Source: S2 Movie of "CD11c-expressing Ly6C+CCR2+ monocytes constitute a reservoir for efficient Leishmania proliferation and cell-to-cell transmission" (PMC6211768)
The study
The authors infect the ear skin of mice with the parasite L. major, measure how fast parasites multiply in different phagocytes, and examine how new host cells become infected.

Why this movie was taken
To watch parasites, resident host cells and newly arriving cells together in living tissue. CD11c-EYFP mice were infected in the ear with DsRed-expressing L. major, then given bone marrow cells from Actin-ECFP mice and imaged by intravital 2-photon microscopy 5 days later, under anaesthesia. The text says 16 days of infection before transfer; the movie caption says 16 weeks. Red: parasites. Green: recipient CD11c-EYFP cells. Blue: transferred ECFP cells. Each frame projects 10-15 slices 3 µm apart; stacks were taken every 10 min. The first and last frames appear to show different sites, so the file probably joins more than one example and the printed clock may restart. Thin white outlines are drawn in the first frame. Scale bar probably 20 µm, as in the matching figure.

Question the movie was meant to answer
Where are the parasites relative to green and blue cells, and does this change over time?

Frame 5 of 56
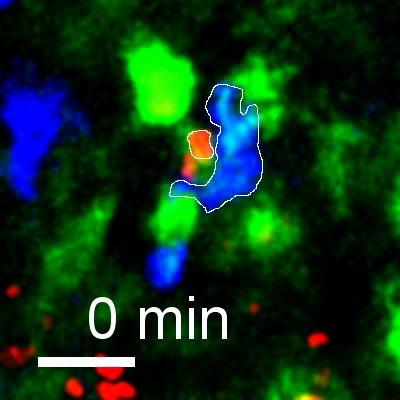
Leishmania major lives in the skin as amastigotes, which multiply inside phagocytes. Without fresh hosts the infection would stall, and the inflamed tissue supplies them by recruiting monocytes from the blood, which can mature into macrophage- or dendritic-like cells, many of them expressing CD11c. Here DsRed marks parasites, EYFP marks the recipient's CD11c-expressing cells, and ECFP marks cells derived from marrow transferred five days earlier, so any ECFP cell is a newcomer. The experiment asks whether parasites pass from established hosts to these newcomers, and whether they do so during close cell contact.

At 0 min, newcomers are already in the infected tissue among the CD11c cells. The outlined ECFP cell is elongated and curved, with a short extension reaching a CD11c cell, as expected of a motile or probing phagocyte. It bends around the outlined parasite, about 5 µm across if the bar is 20 µm, but the two outlines remain separate. The parasite's signal mixes with EYFP, so it probably sits in or against a dim CD11c cell; a 30–45 µm deep projection cannot prove it is inside. Other parasites cluster away from any bright labelled cell, perhaps in unlabelled hosts. Uptake by the newcomer is not evident yet.

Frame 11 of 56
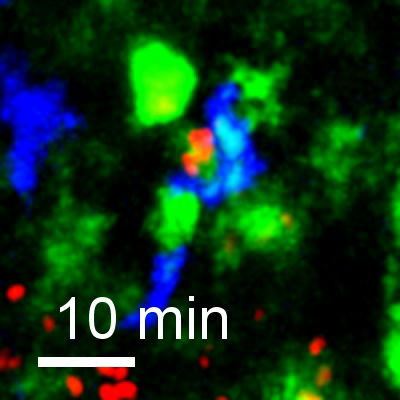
The outlined newcomer holds its position against the parasites while reshaping around them, behaviour that suggests sustained contact rather than a passing encounter. After 10 minutes its body has narrowed, its lower arm is thicker and still reaches the CD11c cell, and its inner edge now abuts the parasite. DsRed overlaps slightly with ECFP along that edge, but the parasite pair keeps its place and still mixes with EYFP. The contact has therefore probably tightened without visible transfer, although overlap in depth could look the same.

The newcomer on the far side of that CD11c cell has stretched from about 10 to 20 µm, keeping one end against the CD11c cell. Actin-driven protrusion could do this at roughly 1 µm/min, showing that recruited cells actively probe the tissue. By contrast, most other parasites barely shift; amastigotes lack a motile flagellum, so their spread depends largely on host cells carrying them or taking them up.

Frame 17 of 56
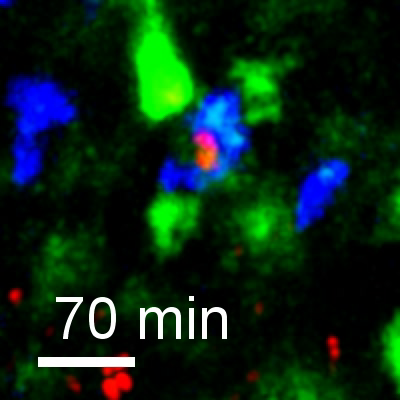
The outlined newcomer now appears to be taking over the parasites. From 20 to 40 min a small DsRed spot lies at its inner edge with ECFP overlap, while the main parasite group still shares signal with dim EYFP. By 50–60 min the group has compacted against the newcomer; since 0 min, ECFP over it has risen about five-fold while EYFP over it has fallen by roughly two-fifths. Neighbouring CD11c cells dimmed by more than a quarter too, so only part of that loss belongs to this host. At 70 min the newcomer's rounded body partly encloses the parasites. Phagocytosis of parasites, perhaps with remnants of their host, would fit this gradual change. Transfer is not proven: the lower part still mixes with EYFP, and the projection could stack two cells.

The second newcomer behaves differently. It shortens by 30–40 min; then an ECFP cell, probably the same one, slips past the CD11c cells at roughly 1.2 µm/min, meets the first newcomer's lower end at 60 min and moves off without a visible parasite. Recruited cells can thus patrol infected tissue or stop at a parasite site. Meanwhile, the bright CD11c cell extends a process away from the contact.

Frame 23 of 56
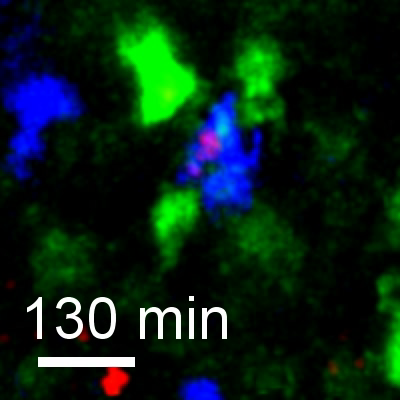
The newcomer has probably taken in the parasites and is now holding them. The main change comes between 70 and 80 min, when the part of the cluster that mixed with EYFP breaks into smaller, dimmer spots and the brightest DsRed body overlaps ECFP. The newcomer then changes shape repeatedly, losing its arm toward the lower CD11c cell, varying between about 24 and 30 µm in length and sending out a thin process by 130 min, yet most of the DsRed stays with it. That persistence favours uptake over chance stacking, although at 120 min the DsRed lies at its edge, so some parasites may still be only attached.

A weakly EYFP-positive pocket beside the parasites could be swallowed remnants of the former host, or an underlying cell. The smaller spots may be separated parasites or debris; dimming alone cannot show killing.

The patrolling newcomer moves on at about 1.1 µm/min and is gone by 90 min. The bright CD11c cell reshapes; its faint DsRed spot is clearest at 80 min and then weakens, so a parasite load there is uncertain.

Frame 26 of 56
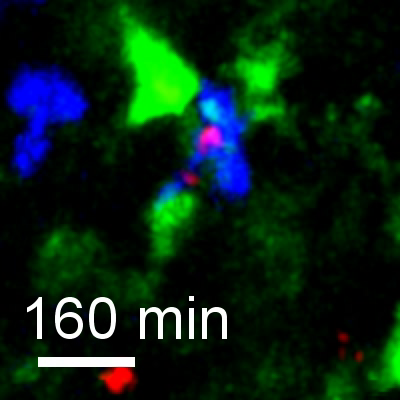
The newcomer continues to hold its main parasite cargo while remodelling around it, so the association now looks like stable carriage. The cell spreads broadly at 140 min, narrows to an elongated form about 30 µm long at 150 min and shortens by 160 min, yet the brightest DsRed body stays overlapped with ECFP. Its DsRed, dimmer at 130 min, brightens again, so that dimming need not mean damage; a depth shift could explain it. A strip of mixed ECFP and EYFP signal moves with the cell as it reshapes. The newcomer has carried such a strip since 0 min, so it is not evidence of host material swallowed with this parasite. The neighbouring newcomer, equally bright in ECFP, shows almost no EYFP, which argues against simple bleed-through; material taken from CD11c cells earlier is a possible source.

The newcomer also regrows a slender arm toward the lower CD11c cell, advancing about 4 µm in the last 10 min, until its tip overlaps that cell. The arm is continuous at 150 min but thins at 160 min near a smaller DsRed spot lying along it, about 9 µm from the main body. The arm may be probing its neighbour or holding a separated parasite; nothing shows onward transfer. Its upper end also touches the bright CD11c cell, while the neighbouring newcomer stays put without visible parasites.

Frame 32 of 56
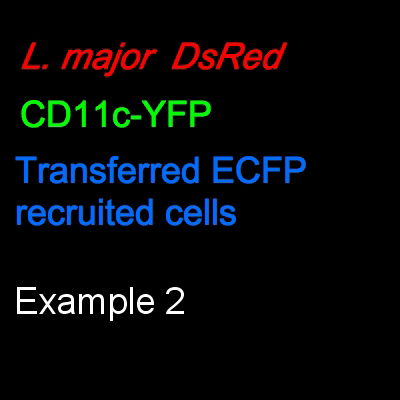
The tissue does not advance in this interval: the first example stays at 160 min, then a title card announces a second. The end state is still informative. At 0 min the parasite and newcomer had separate outlines; now the newcomer's contour surrounds the main parasite body almost completely, meeting its outline only at a notch facing the bright CD11c cell. This fits a recruited phagocyte having taken up *L. major* from, or together with, a dim CD11c host over roughly an hour. The contour is the authors' reading of a projection, however, so it does not prove internalization.

The contour also stops short of the smaller DsRed spot and the ECFP patch against the lower CD11c cell. Because the arm was continuous ten minutes before the held time point and only weak ECFP now bridges the spot, the patch is probably the far part of a thinned arm, though a pinched-off fragment is possible. The next example should be judged afresh, as its cells are probably different.

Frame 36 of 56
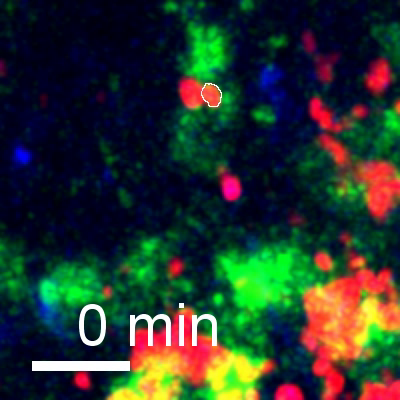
This second site starts with many parasites already housed in CD11c cells and with newcomers still sparse. DsRed masses roughly 20–30 µm across overlap EYFP extensively, as expected of phagocytes packed with multiplying amastigotes, perhaps several together, although stacking in the projection adds to the overlap. Infection is uneven: the bright CD11c cell beside one mass carries little DsRed, so proximity alone has not filled it.

The outlined parasite body, about 4–5 µm and so one or a few amastigotes, lies with a second body between a bright EYFP patch and a dimmer one. Its slight mixing with EYFP suggests a CD11c host, but it could be merely attached or extracellular. No ECFP cell touches it; the nearest, faint signal is about 10 µm away. Unlike the first example, this one therefore begins before visible newcomer contact. Elsewhere, one parasite mixes with ECFP signal but lacks a recognizable ECFP cell body around it, so earlier uptake there is uncertain.

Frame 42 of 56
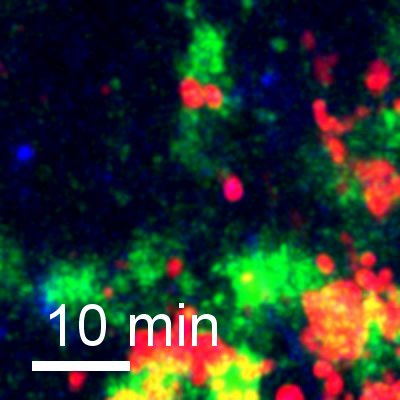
The parasite pair stays with its probable CD11c host, while a newcomer may be beginning to reach it. Over 10 minutes both parasite bodies move less than about 1 µm and remain tucked under the bright EYFP patch. The dimmer EYFP area below them narrows, so the host may be reshaping. The nearby ECFP signal shrinks to a small spot, while a faint patch mixing ECFP and EYFP appears within 2–3 µm of the originally outlined parasite. This could be a thin newcomer process extended toward it, but with no continuous cell body visible, contact and uptake remain unproven.

The bright CD11c cell beside the large parasite mass extends a few micrometres toward a neighbouring parasite, consistent with active probing. A DsRed spot overlapping it becomes clearer; a small parasite load coming into better focus could explain this as well as new uptake. The heavily infected masses hold their places, as expected of parasites confined within relatively stationary hosts.

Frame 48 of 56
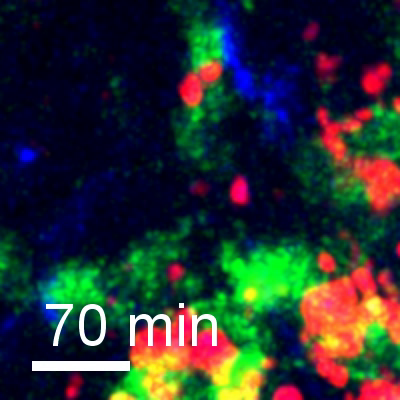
The newcomer has now engaged the probable CD11c host, but has not visibly taken its parasites. Patchy ECFP signal near the host at 20–30 min becomes a brighter body along its flank by 40–50 min, then a stretched cell just over 30 µm long by 60–70 min, as a recruited phagocyte would look when crawling or spreading along its neighbour. Some of it may also have risen into the imaged depth.

The parasites barely shift until 50 min. Between 50 and 60 min the originally outlined one moves about 4–5 µm up toward the contact, while its partner stays nearly still. Amastigotes do not swim, so the host probably reshaped and carried it; a pull from the newcomer is possible. The gap between this parasite and the newcomer closes from about 5 µm at 50 min to 2 µm at 60 min and less than 1 µm at 70 min, so they lie almost side by side in projection, still without clear ECFP overlap on the DsRed.

The host's bright EYFP patch has faded by about a quarter since 10–40 min, while other CD11c cells in view stay steady, so this cell is reshaping, losing signal or leaving the imaged depth on its own. The small parasite spot in the bright CD11c cell persists, supporting a genuine load.

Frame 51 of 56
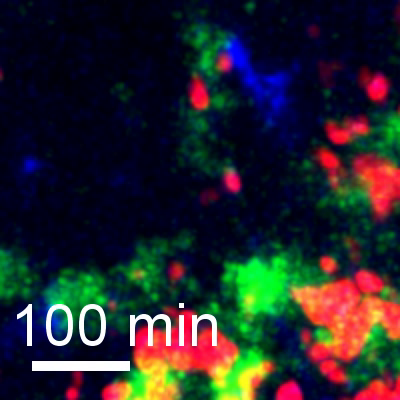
The newcomer now appears to be drawing a parasite away from the probable CD11c host, and ECFP begins to overlap it, though uptake is not yet shown. The two parasites stay touching until 80 min, then part by 90 min. By 100 min their centres are between 8 and 9 µm apart, up from 5–6 µm. The one nearer the newcomer, probably the outlined one, has moved about 3 µm to lie against its upper edge, and the half facing the newcomer now carries clear ECFP signal, while its partner does not and stays in the dim EYFP area. A phagocyte pulling on a parasite, or beginning to wrap around it, would fit; a host breaking up or reshaping could also separate them, and overlap at an edge can arise from depth.

The newcomer retracts its upper end, shortening to about 20 µm, and spreads a forked lower end, so it is anchored and remodelling rather than passing by. The host's upper EYFP patch loses about 30% between 70 and 80 min while other CD11c cells hold steady, so this cell is changing, perhaps by damage or by slipping in depth. Its further fading by 100 min matches a dimming of about a fifth to a quarter in other CD11c cells. Other parasites dim then too, so the displaced parasite's weaker signal is not evidence of killing.

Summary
*L. major* amastigotes cannot swim, so they depend on phagocytes for shelter and spread. Recruited cells offer new hosts, and these two sites suggest that parasites reach them during prolonged contact with established CD11c cells.

At the first site, an ECFP newcomer curved around parasites sharing signal with dim EYFP at 0 min, tightened against them by 10 min, and partly enclosed them by 70 min. ECFP over the parasites rose as EYFP fell, although neighbouring CD11c cells dimmed somewhat too. Between 70 and 80 min the EYFP-associated part of the cluster broke up. The newcomer then kept the main parasite body through repeated shape changes until 160 min. Another newcomer passed by without visible parasites.

At the second, heavily infected site, a parasite pair sat with a probable CD11c host. A newcomer gathered beside it from 20–50 min. One parasite shifted toward that contact by 60 min, separated from its partner by 90 min, and at 100 min lay at the newcomer's edge with ECFP over its near half. Most parasite masses barely moved.

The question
The movie answers this largely for two selected parasites. Parasites are found with CD11c cells, beside newcomers, and away from bright labelled cells, and a few change position relative to these cells. In the first example, the outlined parasite is separate from the newcomer at 0 min (frame 5), partly enclosed at 70 min (frame 17), and within the authors' contour at 160 min (frame 29). In the second, a parasite moves from its probable host toward a newcomer (frames 42–51), and the authors' closing contour at 100 min places it inside the newcomer, at its edge (frame 54). Both support transfer from, or together with, a CD11c host; the second catches only its start and is weaker. Later work with the same kind of preparation found that EYFP around parasites fell only as ECFP rose, with no detectable extracellular phase (PMC10443809). Projected stacks cannot prove internalization, and two selected sites cannot show how common transfer is.

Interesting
1. The first newcomer already contains mixed ECFP and EYFP signal at 0 min, before visible uptake, and carries it throughout. A neighbouring newcomer equally bright in ECFP shows almost no EYFP, so simple bleed-through is unlikely. Earlier nibbling of CD11c cells is a possible source: newcomers in CD11c-YFP skin do acquire YFP, more so when infected (PMC10443809). Overlap in depth remains possible, so confidence is moderate. Single-slice imaging, with ECFP recipients lacking EYFP as controls, would test this.

2. Newcomers respond differently: one stays with parasites for 160 min while another travels at about 1.2 µm/min and leaves. Cell type, activation or local host damage could decide who stops. The behaviour is clear, its cause unknown. Tracking many cells with monocyte, neutrophil and death markers would help.

3. Neighbouring CD11c cells carry very unequal loads at the second site, with one bright cell keeping only a small DsRed spot beside a packed mass. It may resist infection, kill parasites or be newly infected. The contrast is fairly certain. A parasite proliferation reporter, viability marker and single-slice imaging could distinguish these.

